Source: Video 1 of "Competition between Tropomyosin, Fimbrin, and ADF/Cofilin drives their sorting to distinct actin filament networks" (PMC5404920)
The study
The authors mix purified actin with fluorescently labelled fission yeast actin-binding proteins (tropomyosin Cdc8, fimbrin Fim1, ADF/cofilin Adf1) and film them by multi-colour TIRF microscopy, which images only close to the glass, to study how these proteins associate with actin filaments and affect one another.

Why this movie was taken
It is part of the basic description of Cdc8 with actin alone. There are no cells. Actin (green, 15% Alexa 488-labelled, from chicken or rabbit skeletal muscle) assembles into filaments in a flow chamber; Cdc8 (magenta, Cy5-labelled through an engineered cysteine, I76C) is present in the same mix. Three panels, side by side, each with 1.5 µM actin: left 1 µM Cdc8, middle 1.25 µM, right 2.5 µM. Overlap of the two colours looks pale or whitish. The clock in each panel is in seconds, 0 to 435, about 5 s per frame. Scale bar 5 µm.

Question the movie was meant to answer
How does Cdc8 associate with assembling actin filaments over time, and does this depend on Cdc8 concentration?

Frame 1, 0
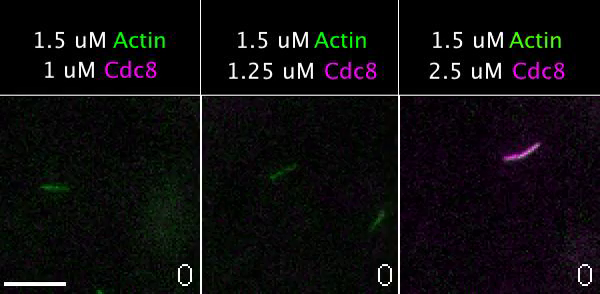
Purified actin is polymerising here with the fission yeast tropomyosin Cdc8 and no other regulators. ATP-actin monomers form nuclei slowly, then add to both filament ends, faster at the barbed end. Cdc8 is a two-stranded coiled coil that, from other work, spans about four actin subunits along one side of the filament, so a fully dressed filament carries two parallel cables. A single Cdc8 molecule holds actin weakly, but neighbours bind end to end, stabilising each other into a continuous cable. Such cooperative loading should depend steeply on concentration: rare first binding, then spreading. In yeast, Cdc8 decorates actin in the contractile ring and in formin-built cables. With actin fixed at 1.5 µM, the experiment asks when and where Cdc8 loads as its supply rises.

Assembly is already under way at clock 0, since each chamber holds one or more short filaments, roughly 1.5–3 µm long. At 1 µM Cdc8 the filament shows no Cdc8 clearly above background. At 1.25 µM one filament looks equally bare, but a second, near the field edge, already carries weak Cdc8 over about half its length, so neighbours in one solution differ from the start. At 2.5 µM, Cdc8 already lines essentially the whole filament, so loading there has kept close to assembly. This fits a concentration threshold, though one frame cannot show whether lower concentrations prevent loading or merely delay it.

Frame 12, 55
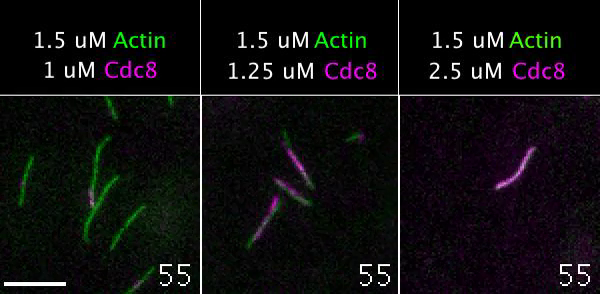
Cdc8 loading now separates into rare initiation followed by spreading. At 1 µM, a short Cdc8 patch appears by clock 5–10 on the original filament and, apparently on that same swinging filament, lengthens only from about 1 to 1.5 µm by 55, while actin elongates and new filaments arrive largely bare. At 1.25 µM, a patch is visible by 15, and by 55 Cdc8 covers most of several filaments but leaves actin-only tips. So 1.25 µM delayed loading rather than preventing it.

The first patches lie within filaments, with bare actin on both sides. Probably a few Cdc8 molecules dwell long enough there for neighbours to join end to end. At 1.25 µM loading also has a second step: one patch is evenly dim at 35, but by 45–55 its Cdc8 signal has roughly doubled over a stretch of about 1.5–2 µm with no matching rise in actin. In muscle tropomyosin two such levels mark one and two sides of the filament occupied (PMC6287813), so a second Cdc8 cable has probably begun beside the first.

The bare tips are probably actin newly added, faster than Cdc8 can extend over it. At 2.5 µM, the filament lengthens from roughly 3 to 5 µm and stays coated, so Cdc8 keeps pace without blocking growth.

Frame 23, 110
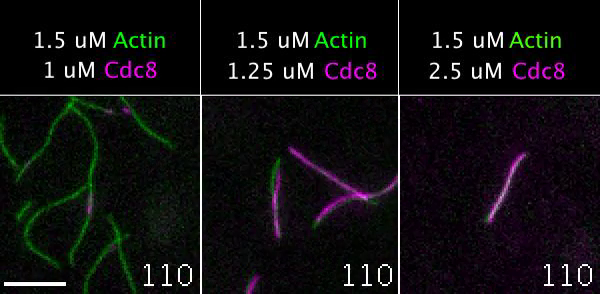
Actin elongation is outrunning Cdc8 spreading at 1 µM, whereas at 1.25 µM spreading has nearly caught up. At 1 µM, filaments become much longer, but Cdc8 remains in rare patches about 1–2 µm long, now on several filaments, with long bare stretches around them. Occasional initiation therefore does not ensure extension; probably end-on addition barely exceeds loss from the patch ends. Bare actin now extends several micrometres beyond the original patch, perhaps too far for growth alone, so end-to-end annealing or an overlapping filament may contribute.

At 1.25 µM, one filament carries two Cdc8 segments with a gap at 65, then looks nearly continuous by 80, supporting merging patches. Coats also brighten as they lengthen: the commonest Cdc8 level along these filaments roughly doubles between 35–55 and 85–110, so most probably now carry cables on both sides of the filament. By 110, coats span most of each filament, with short bare ends where actin is probably newest.

At 2.5 µM, the coated filament reaches about 6.5 µm, growing near 30 nm/s versus roughly 50 nm/s for measurable filaments at 1.25 µM. Dense Cdc8 might slow elongation, but one filament cannot establish that.

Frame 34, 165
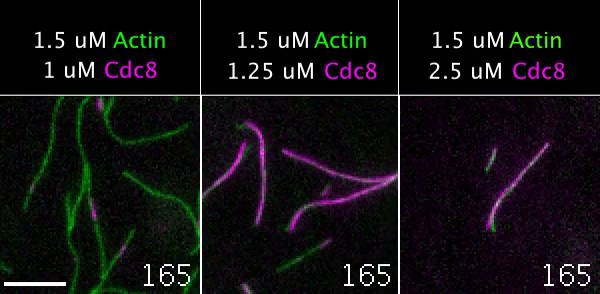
Each filament has to start its own Cdc8 coat, even where Cdc8 is already abundant on its neighbours. At 1.25 µM, a bare filament about 2.5–3 µm long comes into view by clock 130 beside nearly fully coated ones. It lengthens without detectable Cdc8 until about 145, then gains a dim patch at or near one end that is clear by 150 and remains at 165. The lag is therefore probably the wait for a stable nucleus, not a chamber-wide delay. This patch shows that initiation is not confined to filament interiors, as my earlier note might suggest. The older filaments stay coated up to short bare tips while growing.

At 1 µM, patches persist and lengthen only slightly as actin extends, consistent with addition nearly balancing loss.

At 2.5 µM, the coated filament reaches about 9 µm, having grown near 50 nm/s over this interval, which weakens the suggestion that dense Cdc8 slows elongation. A short second filament, distinct by 160, already carries Cdc8 over much of its length at 165, but at roughly half the brightness of the older coat. Initiation here is probably fast, with only one side of this filament filled so far.

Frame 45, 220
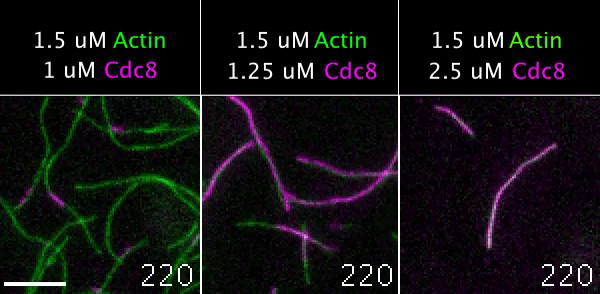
Cdc8 covers the late filament at 1.25 µM by merging two patches, so its coat did not simply spread from the end where loading began. The first patch stays dim and about 1 µm long at that end, while a second appears in the interior around 185. By 195–200 the interior patch is about twice as bright as the first, and by 210 the two have joined; Cdc8 spans roughly 6 µm by 220. The sharp step in Cdc8 signal, with no step in actin, probably marks where one cable on the filament becomes two, one on each side.

A bare 2–2.5 µm filament arrives at 175, and by 185 the late filament is longer by about that much and stays continuous, so end-to-end annealing is likely. About 3 µm at that end stays bare, probably because the coat has not reached it.

At 2.5 µM, loading is fast but not instantaneous, which refines my earlier view: the new filament is bright toward one end at 175 but dim toward the other, then nearly covered by 190. The older one reaches about 11 µm, growing near 35 nm/s under its coat.

At 1 µM, patches remain near 1–2 µm while mostly bare actin accumulates, so spreading, as well as initiation, depends on Cdc8 supply.

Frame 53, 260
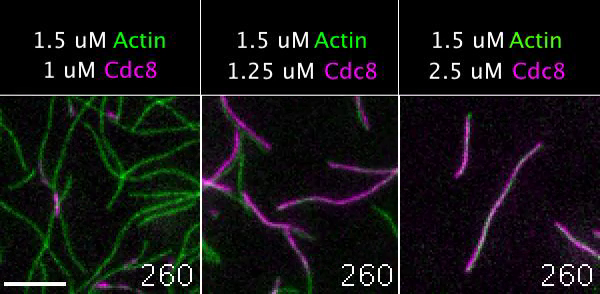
Cdc8 binding at 1 µM is probably limited by weak affinity, not by too few molecules. With about four subunits per Cdc8, 1.5 µM actin offers sites for roughly 0.4 µM coiled coils (0.75 µM counted as single chains), so 1 µM could in principle cover it all. Yet mostly bare actin now crowds that chamber, and most patches remain about 1–2 µm long.

At 1.25 µM, Cdc8 extends along the filament crossing the late one, but the late filament's outer 3 µm or more is still bare: the bright edge of its coat does not gain on the tip. Actin may be adding there as fast as Cdc8 advances, or spreading may be slower in that direction. The other end of the same filament carries only the dimmer Cdc8 level, probably a cable on one side, so the two sides of a filament fill independently. Other bare filaments again lie beside coated ones.

At 2.5 µM, both earlier filaments keep growing under their coats, to about 12.5 and 5 µm, near 35 nm/s. A third, visible by 230–235, is already coated, consistent with rapid loading, though it may have loaded before reaching the glass.

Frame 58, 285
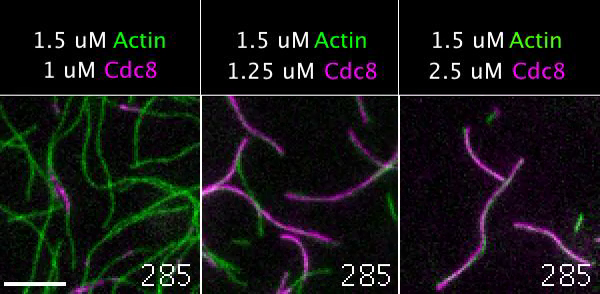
Even at 2.5 µM, Cdc8 does not load the moment actin forms. A filament about 1–1.5 µm long appears by clock 270 near the coated third one and is still largely bare at 285, and another short one shows at most partial Cdc8. A short filament offers few places for a coat to start, so a brief lag is expected. The longest filament reaches about 13 µm under its coat, with no slowing.

At 1.25 µM, two Cdc8 segments about 1 µm apart at 265 look like one smooth coat at 275, but they belong to two filaments. One is the late filament, whose bare outer stretch still leads into a sharp coat edge. The other enters from the field edge, coated but with a bare tip. The two separate partly at 280, and by 285 that bare tip projects beyond their crossing. The closing gap was therefore contact, not spreading or annealing, and the late filament's coat edge is still stalled.

At 1 µM, an apparently longer patch is probably two neighbouring patches brought together by filament motion.

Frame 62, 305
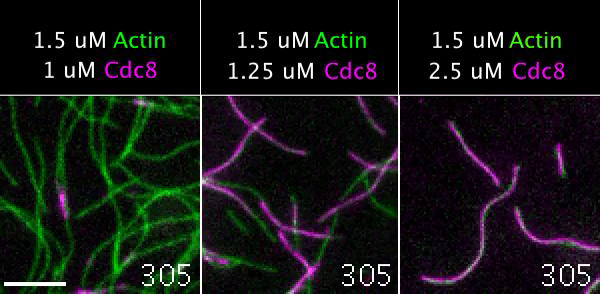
Short actin filaments at 2.5 µM acquire Cdc8 within tens of seconds. After the bare filaments near 285, a short one carries partial Cdc8 at 290–295, and by 305 a similar one, now about 2.5 µm long, is nearly covered and about as bright as the older coats. These filaments drift far between frames, so I cannot be certain it is the same one. The longest coated filament nears 14.5 µm.

At 1.25 µM, the two filaments that seemed joined at 275–285 lie clearly side by side by 290–295. The late filament keeps a bare outer stretch of about 4 µm that runs straight into a sharp coat edge, and its neighbour has a coated body with its own bare tip. Growing actin therefore still leaves that coat edge behind. Bare filaments also lie against coated ones, so contact alone does not pass on a coat. By 305 a short filament crossing a coated one shows a Cdc8 patch with bare actin beyond it, another late initiation.

At 1 µM, the two apparent patches separate at 290, then lie together again by 305. The brighter spot is therefore probably overlap, not new loading.

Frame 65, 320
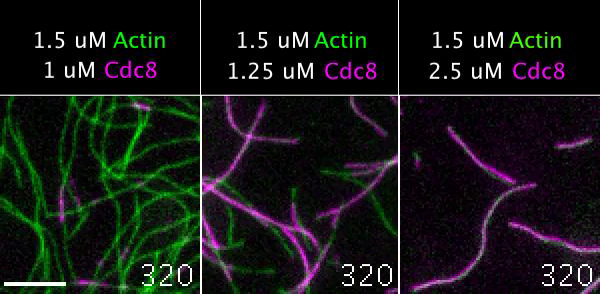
At 2.5 µM, Cdc8 can bind filaments barely 1 µm long. A new short filament visible by clock 315 already shows Cdc8 beside its actin signal at 320, though drift between exposures hides how much is coated. A brief lag therefore need not last until a filament is long; at this supply, stable starts are probably frequent. The short filament that was nearly covered at 305 is now coated along its roughly 3 µm, and the longest is near 15 µm, still growing under its coat.

At 1.25 µM, a bare filament about 2–2.5 µm long lengthens while remaining without detectable Cdc8, even as it touches a coated neighbour. The short crossing filament seen at 305 keeps its Cdc8 segment and a bare tip of about 1 µm, and a second, long bare filament gains a patch near one end from 310. Coated and bare filaments thus continue to share one solution, as expected if each must wait for its own nucleation.

At 1 µM, the bright patch again resolves into dimmer Cdc8 segments on neighbouring filaments by 320, supporting overlap over new loading. An isolated patch has crept from about 1 µm near clock 85 to 2 µm, so spreading is very slow rather than absent.

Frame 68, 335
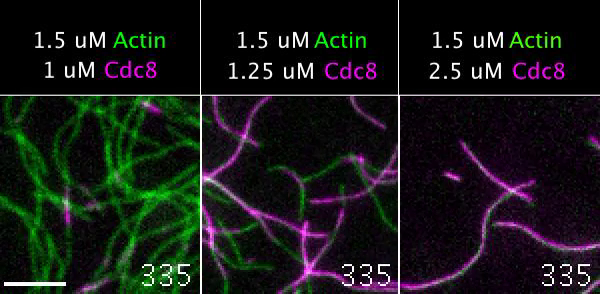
At 2.5 µM, Cdc8 completes a coat on a new filament within about 20 s of its appearance. The roughly 1 µm filament first seen by clock 315 shows Cdc8 toward one end and bare actin toward the other at 330, then is essentially covered by 335. Its coat therefore probably started locally and spread. Two older coated filaments cross without bundling or fusing, and the longest now reaches the edge of the field, so its growth can no longer be measured.

At 1.25 µM, the filament that has carried a patch since about 305 swings out of the crossing by 335 and shows a dim Cdc8 segment of roughly 3 µm with bare actin at both ends. This is continued spreading from that earlier start rather than a new one, and the low, even signal suggests a cable on one side only. The patch that began at 310 on another filament is brighter by 335 but still just over 1 µm long. Mostly bare filaments persist nearby.

At 1 µM, patches hardly spread through the growing actin mesh. The filaments look thicker at 335 largely from softer focus, so this is not evidence of bundling.

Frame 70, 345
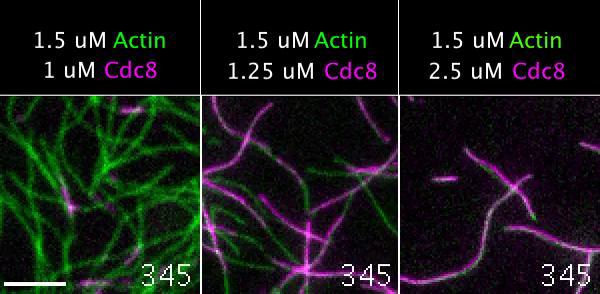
At 2.5 µM, an elongating actin end briefly outruns its Cdc8 coat. One of the two crossing filaments shows a trace of bare actin at one tip at clock 340 and a clearer bare stretch, under 0.5 µm, at 345, about what 10 s of growth should add. This is probably its fast, barbed end, where subunits join before Cdc8 extends over them, though motion between exposures could exaggerate the gap. The short filament coated by 335 lengthens to nearly 2 µm and remains covered.

At 1.25 µM, the filament that swung clear by 335 carries a dim Cdc8 segment that lengthens from roughly 3 to 4 µm by 345, with over 2 µm of bare actin beyond it. Cdc8 is probably joining end to end along one side, since the signal stays near the lower of the two levels seen here. The filament's other end now meets a coated filament, but the frames cannot distinguish contact from annealing.

At 1 µM, patches shift with their filaments, with no measurable spreading over 10 s. A bright actin junction at 340 loosens by 345, so it was probably overlap, not stable bundling.

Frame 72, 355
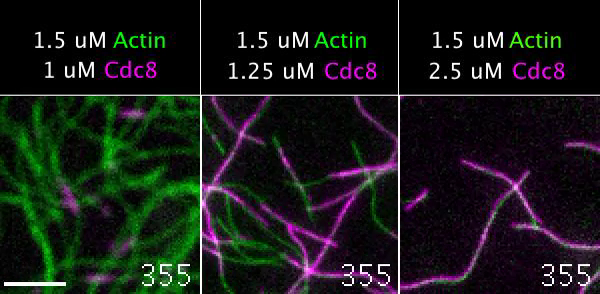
At 1.25 µM, Cdc8 coats start independently even on filaments that touch coated neighbours. The partly coated filament whose end met a coated one at clock 345 still abuts it at 350, but by 355 the two ends have clearly parted. That was therefore contact rather than annealing. The freed filament has a short bare tip, then a Cdc8 segment of roughly 4–5 µm, then more than 2 µm of bare actin. With bare actin on both sides, the coat probably began inside the filament and was not passed on from its neighbour's end. About 2 µm of the coat near the upper end has become roughly twice as bright as the rest, probably a second cable starting on the other side of the filament. Bare filaments persist nearby.

At 2.5 µM, the bare tip seen at 345 swings onto another coated filament by 350, but a trace of bare actin still shows beside the contact at 355, so Cdc8 has not clearly caught up. The short filament, now just over 2 µm, rotates and remains coated.

At 1 µM, the same few patches persist without clear spreading; their apparent broadening at 355, like that of the actin, is defocus.

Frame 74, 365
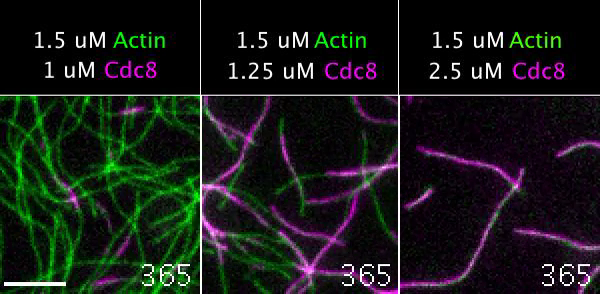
At 1.25 µM, Cdc8 is spreading along the recently freed filament. Its coat covered roughly 4–5 µm at clock 355 and now reaches about 6 µm, mostly toward the lower end, where the bare stretch shrinks from over 2 to about 1.5 µm. Both actin tips remain bare. The lower part of the coat is dim and the upper part about twice as bright, so Cdc8 molecules are probably joining end to end as a single cable in the lower part, with a second cable beside it only above.

At 2.5 µM, the filament ends meeting beside the long filament part by 360, and one still shows a short bare tip, under 0.5 µm, at 360–365. Cdc8 there probably keeps following a growing end at a short distance. Their separation also shows that ends of coated filaments can touch without annealing. The short filament, now about 2.5 µm, stays coated as it grows.

At 1 µM, sharper focus confirms a mesh of thin, mostly bare filaments. The clearest Cdc8 patches measure about 2.5 µm. An isolated one has lengthened at only about 6 nm/s since early in the movie, many times slower than actin growth.

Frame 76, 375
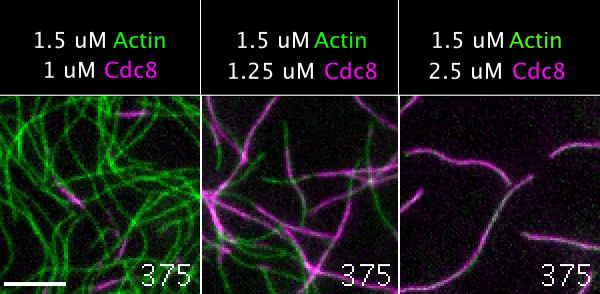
Cdc8 spreading along an actin filament looks lopsided at 1.25 µM. On the recently freed filament, the bare upper tip lengthens from about 1 µm at clock 365 to about 2 µm by 375, roughly what elongation should add, while the coat edge barely advances that way. Cdc8 signal still extends toward the lower end, which keeps a shorter bare tip. Measured from the brightest part of the coat, the upper tip moves away while the lower tip does not, so the upper one is probably the fast-growing barbed end. In muscle tropomyosin, cables extend at similar rates both ways (PMC6287813), so a Cdc8 preference for one direction is not needed to explain this. Nearby, a filament swings clear of its neighbour to show coat followed by 1–2 µm of bare actin, confirming that bare ends are easily hidden by overlap.

At 2.5 µM, the two filaments that crossed part by 370 with Cdc8 almost up to both ends, then nearly touch again without joining. Any bare tip is now too short to measure. Another filament enters the field already coated.

At 1 µM, the clearest patch approaches 3 µm, so loading remains very slow.

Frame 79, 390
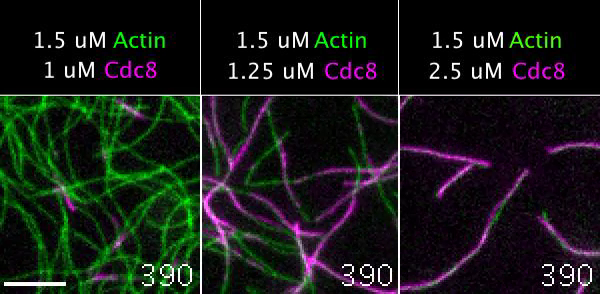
At 1.25 µM, Cdc8 spreading remains lopsided. On the freed filament, the bare upper tip stays just over 2 µm long. That tip still moves away from the brightest part of the coat, by about 0.5 µm over 15 s, while the upper coat edge advances more slowly and the lower tip stays almost still. This supports the upper tip being the fast barbed end, with actin added there at least as fast as Cdc8 follows. A bare stretch of about 1 µm persists at the lower end.

At 2.5 µM, the short filament that had slid partly out of view drifts back fully by clock 380–385, now about 3.5 µm long and still coated, and by 390 one end rests against the side of a longer one. The resulting fork is probably simple contact, since no branching factor is present. The two long filaments whose ends met around 380 part again, coated to their tips. Another shows an apparently bare tip at 390, but faint displaced Cdc8 signal beside it suggests motion between exposures.

At 1 µM, the clearest patch stays just under 3 µm. The central patch resolves into two crossing segments, so some of its apparent lengthening was overlap.

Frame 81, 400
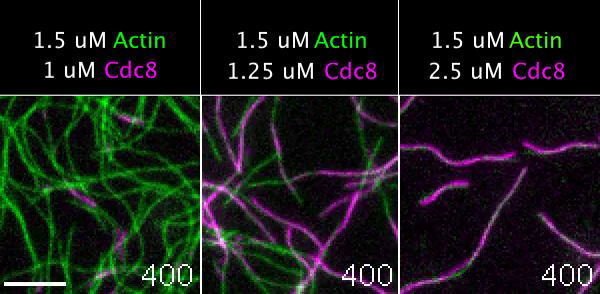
At 1.25 µM, Cdc8 spreading on the freed filament has slowed to a near standstill. Its coat measures roughly 6 µm at clock 400, about its length at 365, and a bare stretch of about 1.5 µm lies beyond the lower edge. The brighter section, probably where both sides of the filament are occupied, has not lengthened either. Spreading toward the lower end was therefore a brief phase. Growing actin may have depleted free Cdc8 enough for addition and loss at the coat edges to nearly balance, but one drifting filament cannot establish that. Its upper end now lies at the field boundary, so its growth is no longer reliable to measure.

At 2.5 µM, the apparent fork comes apart by 395, confirming contact rather than branching, and the released filament is coated throughout. The filament that seemed bare at its tip at 390 carries Cdc8 to its end by 395, consistent with motion between exposures, though fast loading is possible.

At 1 µM, the clearest patches remain just under 3 µm, while two smaller ones drift together and cross without evident spreading.

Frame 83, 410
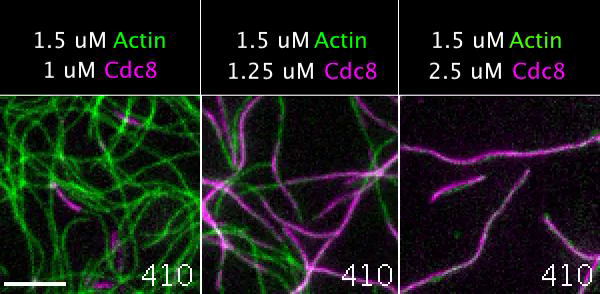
Coated actin ends at 2.5 µM Cdc8 may have annealed. The two long filaments still lay offset, end beside end, at clock 400. By 405 they form one smooth line, which persists at 410. Monomer addition could not build several micrometres in 5 s, so the second filament must have shifted into line. Cdc8 brightens only modestly where they meet, far less than where two coated filaments cross, so any overlap is short. Annealing would mean that a Cdc8 coat does not block end joining, but similar contacts here came apart before, and two frames cannot rule out abutting ends. The short coated filament lengthens to about 5 µm, consistent with continued growth under its coat.

At 1.25 µM, the freed filament swings further into view, showing more than 3 µm of bare actin above its coat and about 1 µm below. The coat stays near 6–6.5 µm, so Cdc8 spreading remains nearly stalled despite ample bare actin above it.

At 1 µM, the clearest patch bends with its filament but stays just under 3 µm, with no clear spreading.

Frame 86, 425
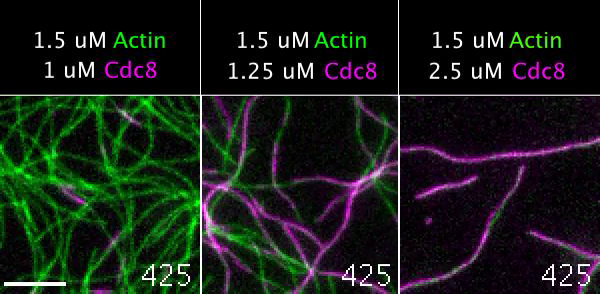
At 2.5 µM, end-to-end annealing of two Cdc8-coated filaments now looks likely. The line that formed by clock 405 stays continuous through 425 while it flexes, whereas earlier end contacts separated. Cdc8 at the join is only slightly brighter than on either side, so the filaments are not lying on top of one another over any long stretch, although a short overlap cannot be excluded. A Cdc8 coat therefore probably does not block actin end joining. The short coated filament rotates and reaches about 5.5 µm, so subunits still add under Cdc8. A nearby spot, actin alone at 410 and with both signals from 415, may be a newly nucleated filament that already binds Cdc8, but its drift makes the start of loading uncertain.

At 1.25 µM, the freed filament's coat still ends about 1 µm short of its lower tip at 420–425, while more than 3 µm above it stays bare. Cdc8 spreading has therefore not resumed, even though both edges adjoin free actin.

At 1 µM, patches remain up to nearly 3 µm amid bare actin. The central one shifts and partly resolves into adjacent segments, which suggests overlap rather than growth.

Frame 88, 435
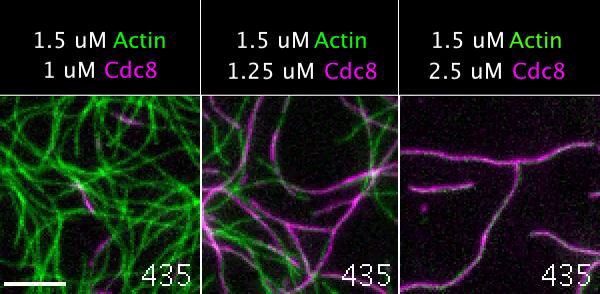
By the end of the movie, Cdc8 supply has produced three different outcomes from the same actin concentration. At 1 µM, a dense mesh of bare filaments carries only a few patches up to nearly 3 µm long, so Cdc8 starts rarely and spreads very slowly. At 1.25 µM, coated and bare filaments lie side by side, as expected near a cooperative threshold, where each filament's start decides its fate. At 2.5 µM, nearly all visible actin is coated.

At 1.25 µM, the freed filament's lower tail swings out by clock 430 and still ends in about 1 µm of bare actin at 435. Its coat, about 6.5 µm long, keeps one bright section and a dimmer one, probably two cables and one, so neither side has finished filling after more than two minutes.

At 2.5 µM, the long upper filament stays continuous, and the slight brightening at its join has faded, while the other's tip meets its side, probably simple contact. The small two-signal spot remains compact, so it could equally be an aggregate rather than a new filament.

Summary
Actin elongates by adding monomers at its ends, while Cdc8 loads in steps. A stable patch forms rarely, and neighbours then probably join it end to end, since one Cdc8 molecule holds actin weakly. A second cable probably follows on the other side of the same filament, because Cdc8 signal roughly doubles in stretches where actin does not.

At 1 µM Cdc8, a patch appears by clock 5–10, but actin outgrows it. By 260 bare filaments crowd the field. Patches do lengthen, but at only about 6 nm/s in an isolated case, reaching nearly 3 µm by the end.

At 1.25 µM, a patch appears by 15 and Cdc8 covers most of several filaments by 55–110, brightening as it does. Filaments arriving later wait their own turn: one stays bare from about 130 to 145, then two patches merge into roughly 6 µm of Cdc8 by 220, leaving one end bare to at least 300. Coated, partly coated and bare filaments coexist to the end.

At 2.5 µM, Cdc8 already lines the first filament at 0. New filaments become covered within tens of seconds, one in about 20 s by 335, and keep growing under their coats. Brief bare stretches show that actin assembles slightly ahead of Cdc8.

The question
Cdc8 associates with assembling actin as discrete patches that lengthen into coats, apparently in two layers, and starting and spreading both depend strongly on its concentration. They are poor at 1 µM, filament-by-filament at 1.25 µM and fast at 2.5 µM.

The movie answers the concentration part clearly in these fields: frames 0, 55, 260 and 435 show the contrast. It answers the mechanism only partly. Frames 35–110, 145–220 and 315–335 support initiation, spreading and merging, but single molecules are not resolved. Drift and crossing filaments imitated gap closure and patch growth several times, so spreading rates remain uncertain. One field per concentration, without replicates, cannot define the threshold precisely.

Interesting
1. At 1.25 µM, single filaments carry two Cdc8 levels about twofold apart (45–55, 205–235, 355–435). Muscle tropomyosin shows the same when one or both sides are occupied (PMC6287813). I am fairly confident, since actin is even across the steps. Counting bleaching steps in each stretch would test it.

2. Far fewer filaments occupy the 2.5 µM field than the 1 µM field by 260–435. Cdc8 might suppress spontaneous nucleation, or coated filaments might be held less well near the glass. The difference is clear, its cause unknown. Pyrene-actin assembly and filament counts over many fields would separate these.

3. The longest coated filament at 2.5 µM averages nearly 40 nm/s, and two filaments probably anneal at 405, staying continuous to 435 with little extra Cdc8 at the join. A coat may therefore leave ends open to subunits and joining. I am confident about growth, moderately about annealing. Mixing coated filaments carrying different actin dyes would test joining.

4. At 1.25 µM, one coat nearly stalls from about 385 to 435, with a lengthening bare stretch toward the probable barbed end and about 1 µm bare at the other. Free Cdc8 may have fallen towards the level where addition and loss balance. Confidence is low, since this is one drifting filament. Constant Cdc8 flow over tethered filaments with marked barbed ends would test this.

